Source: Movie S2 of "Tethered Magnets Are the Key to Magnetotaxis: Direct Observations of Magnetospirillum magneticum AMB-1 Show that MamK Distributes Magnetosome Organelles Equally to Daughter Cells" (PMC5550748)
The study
The authors use live-cell time-lapse fluorescence imaging (HILO microscopy, an inclined laser sheet) to follow magnetosomes, the magnetic organelles of these bacteria, and test what the actin-like protein MamK and its ATPase activity do in their positioning and inheritance.

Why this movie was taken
It is the long recording of wild-type cells, the reference for cells lacking mamK. Green is MamC-GFP, a GFP-tagged magnetosome membrane protein used to mark mineral-containing magnetosomes; it is merged with grey bright-field images showing the cell bodies. Single panel with many cells, held between a poly-L-lysine-coated coverslip and a gellan gum pad in growth medium. The GFP inducer IPTG was not added during imaging. Frames are stated to be 1 min apart, though many frames in the file look like repeats; the printed clock (hours:minutes) runs from 00:00 to 17:00. Scale bar 10 µm.

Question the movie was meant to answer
Where in wild-type cells is the MamC-GFP signal, and does its position or distribution change over the cell cycle?

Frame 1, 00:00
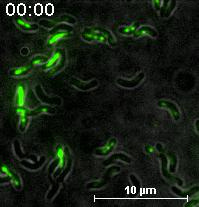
Magnetospirillum builds a compass inside a single curved cell: its inner membrane forms magnetosomes, each housing a magnetite crystal, and in other work these are held in a chain along the cell's long axis, where their small magnetic moments add up. MamK, an actin-like ATPase, polymerizes into filaments that run beside the chain. Division poses a problem, because the chain must be shared between daughters against the magnetic attraction that tends to clump the crystals. The relative M. gryphiswaldense keeps one continuous mid-cell chain and moves each half to its daughter's centre after division (PMC5059902). AMB-1 need not do the same: its chain looks fragmented, with crystals and empty magnetosomes interspersed from pole to pole (PMC9512821). This wild-type recording asks where the chain sits as cells grow and divide, as the reference for cells without mamK.

At the start, the brightest cells carry MamC-GFP as a continuous streak of roughly 2 µm along the cell axis, as expected of closely packed magnetosomes blurred together by diffraction. Others show a row of separate spots, probably a fragmented chain or fewer labelled magnetosomes. Several cells are nearly dark. That probably reflects uneven reporter expression or plasmid loss, so a dark cell need not lack magnetosomes. With no inducer during imaging, the existing label should be diluted by growth, making dimming a poor measure of magnetosome loss. One frame cannot show whether these positions are actively held.

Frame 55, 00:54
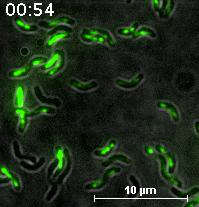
The magnetosome chains hold their places for nearly an hour: each bright MamC-GFP streak keeps its position and orientation within its cell, and gapped rows stay broadly in order. Free clusters would be expected to wander or collapse together in that time, so the chains are probably anchored, though this frame cannot say whether MamK does it. The cells barely lengthen and no division is evident, so inheritance is untested.

What changes is the label. Several dim cells brighten gradually, including the two isolated curved cells and the neighbour of a bright streak, where a second line of MamC-GFP emerges along the axis. Other cells stay dark, so this is not simply a global brightness change. Probably GFP made under low oxygen is now maturing its chromophore, which needs oxygen; residual expression or a focus shift could contribute. New chain assembly need not be invoked. This corrects my earlier expectation of dimming, and plasmid loss cannot explain the cells that brightened.

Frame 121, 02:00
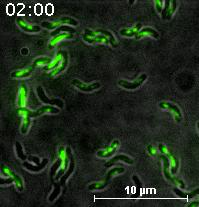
The magnetosome chains stay put for a second hour. The cells shift together, as expected from stage drift, but within each cell the MamC-GFP streak or row of spots keeps its place and orientation along the axis. The two chains in the neighbouring cells beside the brightest cluster remain separate and parallel, with no sign of merging or sliding toward a pole. That strengthens the case for anchoring, probably to a scaffold such as MamK filaments, although a crowded cytoplasm or friction within the chain could also slow movement.

The test is still mild. The left isolated cell probably lengthens by about 0.2 µm, while its neighbour does not grow measurably and no labelled cell clearly divides, so growth is slow and uneven and has hardly pulled on the chains yet.

The brightening has slowed in many cells but not stopped: the cells at lower right gain roughly another third in MamC-GFP and now show clear chains. The brightest vertical streak meanwhile loses about a seventh of its signal and looks thinner. Photobleaching probably outweighs label gain there, so the change need not mean lost magnetosomes.

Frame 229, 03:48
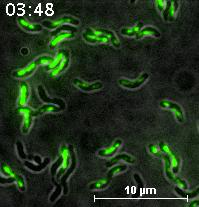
Magnetosome chains keep their axial positions as growth begins to show, and one chain gains a segment. In the diagonal cell near the parallel chains, a faint MamC-GFP tail beside the original cluster brightens from about 02:30 and becomes a second bright segment, separated from the first by a shallow notch, while the original cluster barely moves. New MamC-GFP on magnetosomes already there, added magnetosomes, or a cell end settling into focus could each do this. This cell and its end-to-end partner share one outline with a waist, and each carries its own chain, so they are probably late-dividing daughters; the distance between their chains changes as the partner shifts.

In the S-shaped pair below the centre of the field, the waist between the halves also looks narrow, and each half has its own MamC-GFP focus that neither crosses the waist nor retreats to a pole. The sharing of the chain was not seen.

MamC-GFP strengthens in other labelled cells too, by about a third in the left isolated cell and in the fainter of the two parallel chains, which becomes nearly continuous. A rise lasting hours is longer than simple maturation of existing GFP would be expected to take, so residual synthesis probably contributes. Unlabelled cells remain dark.

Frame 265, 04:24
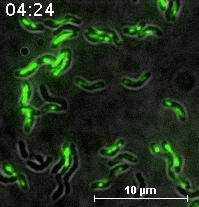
The magnetosome chains remain fixed relative to their cells through another half hour, while the cells continue only slow growth. The two parallel MamC-GFP streaks stay separate and keep their spacing, and the neighbouring end-to-end cells move with their chains as the field drifts. Confinement without merging or sliding still favours anchoring, but cannot identify MamK as the anchor.

In the labelled pair near the lower left, the cell halves now meet at a sharper angle and the waist looks more pinched, with MamC-GFP on both sides. This may be late constriction, with daughters pivoting as their shared envelope narrows, but contact between two already separate cells could look the same. The S-shaped pair also keeps a focus in each half, without a clear final separation.

Most labelled cells end slightly dimmer, by up to about a tenth. They change together, so this dip probably reflects focus or illumination rather than fewer magnetosomes, and it is small beside the gain of the preceding hours, which was strong in dim cells and absent in the brightest streak.

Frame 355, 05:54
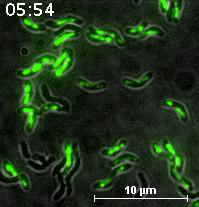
The two bright end-to-end cells come apart abruptly, each keeping a magnetosome chain, and this is probably the first labelled division to finish. Until about 04:36 one outline runs through their waist; between about 04:39 and 04:46 the partner's inner pole swings up beside the end of the diagonal cell and then stays there. The last envelope link probably gave way, though two touching cells could pivot alike. A chain already lay in each half, and each travels with its body.

At the same moment the gap inside the diagonal cell sharpens, between its original MamC-GFP cluster and the outer segment that brightened earlier. The original cluster does not move, so this is less a chain being divided than the edge between an older and a newer bright segment, exposed as the body changes posture. In the vertical cell below, a shallow notch near mid-cell deepens slowly through the interval. That streak is also dimming from saturation, so bleaching may reveal a gap already there.

In other work AMB-1 chains are naturally fragmented, with new magnetosomes added at many sites between old ones (PMC9512821), so neither gap need mean that division is near. Elsewhere chains hold position, including the two parallel ones.

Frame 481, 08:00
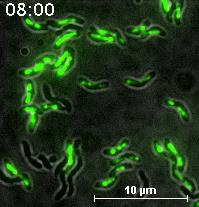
The S-shaped pair separates, and each daughter keeps its magnetosome chain. Its waist thins almost to nothing by about 07:34; then, mostly between 07:40 and 07:54, the two halves shift and the upper one's inner end moves down against the lower one, so they no longer meet through a narrow neck. The last envelope link probably failed. Both MamC-GFP chains brighten and resolve into short rows of spots as this happens, probably because the bodies settle flatter, and neither runs to a pole.

In the uppermost cell of the stacked group above the scale bar, the chain starts this interval as a row of three clusters. The outer two hold still while the middle one shifts by roughly 0.2 µm toward the cluster at one end, leaving one cluster in one half, a pair in the other, and a wider gap near a slight waist. Constriction or local growth may be parting this row, over a very short distance. The vertical cell's break also becomes clearer, and the diagonal cell's gap persists without widening.

The two parallel chains still neither merge nor slide, which again favours anchoring. Among the unlabelled cells at lower left, bodies swing apart between about 06:48 and 07:18, probably daughters separating or a loosely attached cell pivoting; with no MamC-GFP, they say nothing about inheritance.

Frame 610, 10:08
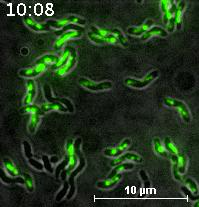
Growth and division now pull more visibly on the magnetosome chains, and gaps open along their length while the pieces stay on the axis. The isolated curved cells lengthen only slightly, by no more than about 0.2 µm. In the separated S-shaped pair, the inner ends slide past each other until they overlap, each chain riding with its body. In the upper cell just right of the leftmost labelled one, the single MamC-GFP streak resolves after about 09:30 into a central segment and a smaller one nearer one end. The bright streak among the unlabelled cells keeps the two-lobed form it has had from the start; its lobes still touch. In the end-to-end pair at the lower right, label fades from the junction and the bodies bend apart, with MamC-GFP left on both sides, as expected if daughters share the chain at late division.

Local spacing-out as the envelope grows or constricts explains this better than transport to the poles, although bleaching, dilution or focus could exaggerate the gaps. The two parallel chains remain separate and in place, so anchoring still holds. Junctions also sharpen between unlabelled cells, suggesting that division does not depend on visible MamC-GFP.

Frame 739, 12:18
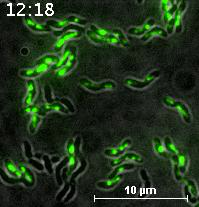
Daughter separation reaches completion in another labelled pair, with a magnetosome chain on each side. At lower left, the lower cell swings up, mostly between 10:52 and 11:00, to lie alongside its partner, then stays there. Such a jump after hours of slow bending suggests the last envelope link gave way, though a loosely attached neighbour could also pivot. Its MamC-GFP moves with the body and stays on the axis. A second cluster appears during the swing, probably because the cell now lies flatter, not because a chain split that quickly. Magnetic attraction between the chains may help hold the pair side by side, but this is a guess.

The bright chain among the unlabelled cells goes from two touching lobes to two distinct clusters, mostly between 10:30 and 11:00, without either lobe moving along the axis. The left isolated curved cell lengthens further, with MamC-GFP concentrating into a focus in its far half. One of the parallel chains also becomes more segmented, yet its pieces stay in line. Again, gaps open in place, with no run to the poles.

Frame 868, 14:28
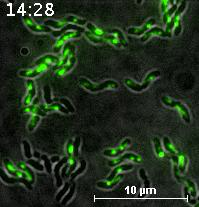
Most magnetosome chains hold their places on the axis, and the one that shifts does so as its cell changes shape. In the leftmost cell of the lower-right group, a compact MamC-GFP cluster moves by roughly 0.3 µm, mostly between 13:08 and 13:28, away from the free pole, which had grown out beyond the nearly stationary cluster over the preceding hours. The body straightens in the same minutes. The cluster may therefore have been carried with the body, as when a daughter separates or a bent cell settles flatter, and movement along the inside of the cell is not established. The other end of this cell is hidden against its neighbours, so I cannot say whether the cluster now lies near a pole or near mid-cell. Loss of an anchor remains possible but is not needed to explain the shift.

Elsewhere growth continues without such movement. The left isolated cell lengthens slightly, and its partner bends more sharply near its middle, possibly before division, with label still on both sides. One of the parallel chains parts into two segments in line, neither merging with its neighbour. Label dims in several cells, so bleaching or dilution may exaggerate gaps.

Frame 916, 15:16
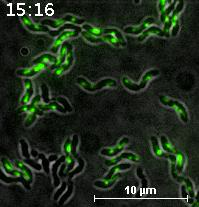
The magnetosome chains hold their arrangement through this interval, and the clearest movement is of a whole cell rather than of a chain inside one. In the crossed group at left, the lowest labelled cell shifts up across its neighbours by roughly 0.4 µm after correcting for drift, mostly between 15:06 and 15:16, and a body with MamC-GFP now appears more clearly above the crossing as well. The chain probably travels with its body, as a loosely attached cell slips or is pushed by crowded, growing neighbours; overlap hides the cell's ends, so I cannot exclude a late separation of daughters.

In the lower-right group, the compact cluster that shifted earlier stays in its new place, neither returning nor continuing. It is therefore not drifting freely, as expected if it simply moved with its body and is still held there; re-anchoring or attraction to neighbouring chains would look the same. The segmented parallel chains stay in line, and the isolated curved cells keep label in both halves without separating. Brightness fluctuates together across cells, so it does not indicate changing magnetosome number.

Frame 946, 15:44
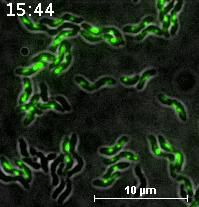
The right isolated curved cell now divides in two, and each daughter inherits a magnetosome chain. This is the cleanest inheritance event so far, since no neighbours overlap it. After hours of gradual lengthening and bending, its halves come apart at the bend between 15:30 and 15:36. The left daughter's new pole swings up beside the other daughter, whose new pole stays below. This abrupt pivot after slow bending probably means the last envelope link failed and released bending stress, and it supports my earlier reading of the sharper bend as preparation for division.

MamC-GFP was already in both halves, so the chain was shared before the daughters parted. The right daughter keeps a streak near its middle; the left keeps a focus toward its old pole, with fainter label extending toward mid-cell. Neither shows a rapid run to the new pole, though any re-centring would need longer to see. The left daughter's brighter label may reflect a flatter posture. Its sibling to the left remains joined, and chains elsewhere hold position.

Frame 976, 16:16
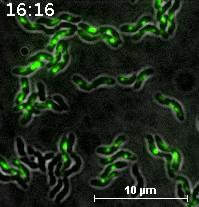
Both new daughters of the right isolated cell keep their magnetosome chains where they inherited them, about 40 minutes after separating. The left daughter's MamC-GFP focus stays toward its old pole, and its sister's streak stays near the middle, each within roughly 0.2 µm. In the related M. gryphiswaldense, daughter chains move to mid-cell at about 18 nm per minute (PMC5059902), which would carry a chain some 0.7 µm in this time; no such run occurs here. The bodies also hold their crossed posture, as expected if the stress released at separation is spent and the surface now holds them.

The left isolated cell probably lengthens slightly, by about 0.2 µm, closing most of the gap to its neighbour; some straightening could contribute. It remains undivided, with label in both halves, though the focus in its right half is fainter.

Elsewhere the chains move with their cells as the field drifts, and the cluster that shifted earlier at lower right keeps its new place. Labelled cells across the field brighten together by about a third from 16:10 to 16:14 and then dim, which points to focus or illumination rather than a change in magnetosomes.

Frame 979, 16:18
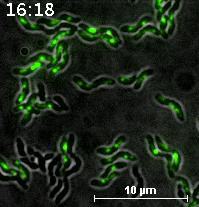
The magnetosome chains and the cells carrying them do not visibly change over these two minutes. Each MamC-GFP streak or focus keeps its place on the cell axis, including those in the two new daughters of the right isolated cell and the displaced cluster at lower right. The left isolated cell is still undivided, with label in both halves. Slight brightness differences among the crowded cells at upper left are no larger than the usual flicker.

Two minutes is a tiny part of a cell cycle that here takes many hours, so growth and division should add almost nothing. The interval shows only that the chains do not jitter along the axis by a resolvable amount on the minute scale. That fits anchoring, but large chains in a crowded cytoplasm might also move too little to see. It cannot tell whether the daughters' chains will later re-centre.

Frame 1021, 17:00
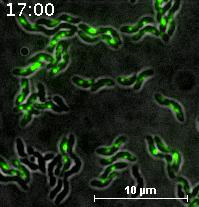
The left isolated cell now divides, about 75 minutes after its neighbour, and both daughters inherit MamC-GFP. The halves come apart at the bend between 16:46 and 16:52: the left daughter's new pole swings up while the other daughter's stays below, much as before. A second abrupt pivot after slow bending supports release of the last envelope link, and this geometry probably reflects the curved cell shape.

The left daughter now shows two clear foci, one near its middle and one toward its new pole. Faint label already lay at both places, so the daughter probably flattened into better focus rather than splitting its chain or sending magnetosomes to the new pole. Its sister keeps a dimmer streak along the axis. The label was again shared before separation.

The earlier two daughters still show no clear re-centring after nearly 90 minutes. Together these divisions fit wild-type chains being parted and held in place, though this movie alone cannot assign that to MamK.

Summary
Magnetospirillum carries magnetosomes, membrane organelles containing magnetite, along its cell axis. In other work, MamK filaments run beside this chain, and AMB-1 chains look fragmented, with crystals and empty magnetosomes interspersed (PMC9512821). Here MamC-GFP marks streaks or rows of spots that largely stayed put within slowly growing cells for 17 hours. Label rose in many dim cells for about 8 hours while the brightest streak faded, and others stayed dark.

Labelled pairs came apart abruptly after slow bending: the bright end-to-end pair at about 04:40, the S-shaped pair at about 07:40–07:54, and the lower-left pair at 10:52–11:00, all probably daughters. The clearest divisions were in the two isolated curved cells, by 15:36 and 16:52. Label lay in both halves beforehand, and all daughters kept some. Gaps also opened or became visible within chains, as in the vertical cell from about 04:00; bleaching of saturated streaks may exaggerate them. One cluster at lower right shifted about 0.3 µm near 13:20 as its cell straightened.

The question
MamC-GFP lies along the long axis, often over the central part of the cell or as segments in both halves, and its position changes little as cells grow and divide. Chains become gapped locally, and both daughters inherit label without visible long-range transport. Comparing 00:00, 04:24 and 10:08 shows the stability; 15:44 and 17:00 show inheritance. The first isolated cell's daughters kept their chains in place for almost 90 minutes, whereas M. gryphiswaldense re-centres its daughter chains within about an hour (PMC5059902).

The movie answers partly. No full birth-to-division cycle was followed in a labelled cell, and individual magnetosomes are unresolved. Stability suggests anchoring, but assigning it to MamK needs the mamK deletion; in the paper's movie of those cells, label sits mostly in compact clusters, some of which change position.

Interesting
First, five labelled pairs bent or thinned slowly, then shifted abruptly at separation. Stored bending stress may be released when the last envelope link fails. I am confident of the shifts, moderately of the cause. Faster imaging with membrane and FtsZ labels, at varied surface adhesion, would test it.

Second, the diagonal cell gained a bright segment beside an older cluster that did not move, between about 02:30 and 04:00. New magnetosomes may be added next to old ones, as proposed for AMB-1, but fresh label on existing ones or a focus change could look the same. Confidence is low. Pulse-labelling old and new MamC in two tags would separate these.

Third, several dim cells brightened for hours without inducer while unlabelled neighbours stayed dark, yet appeared to divide. Residual synthesis, with some delayed GFP maturation early on, is likely, but dark cells could also lack magnetosomes. Confidence is moderate for synthesis, low for absence. Blocking translation during imaging would separate maturation from synthesis; correlative electron microscopy would show whether dark cells contain magnetosomes.

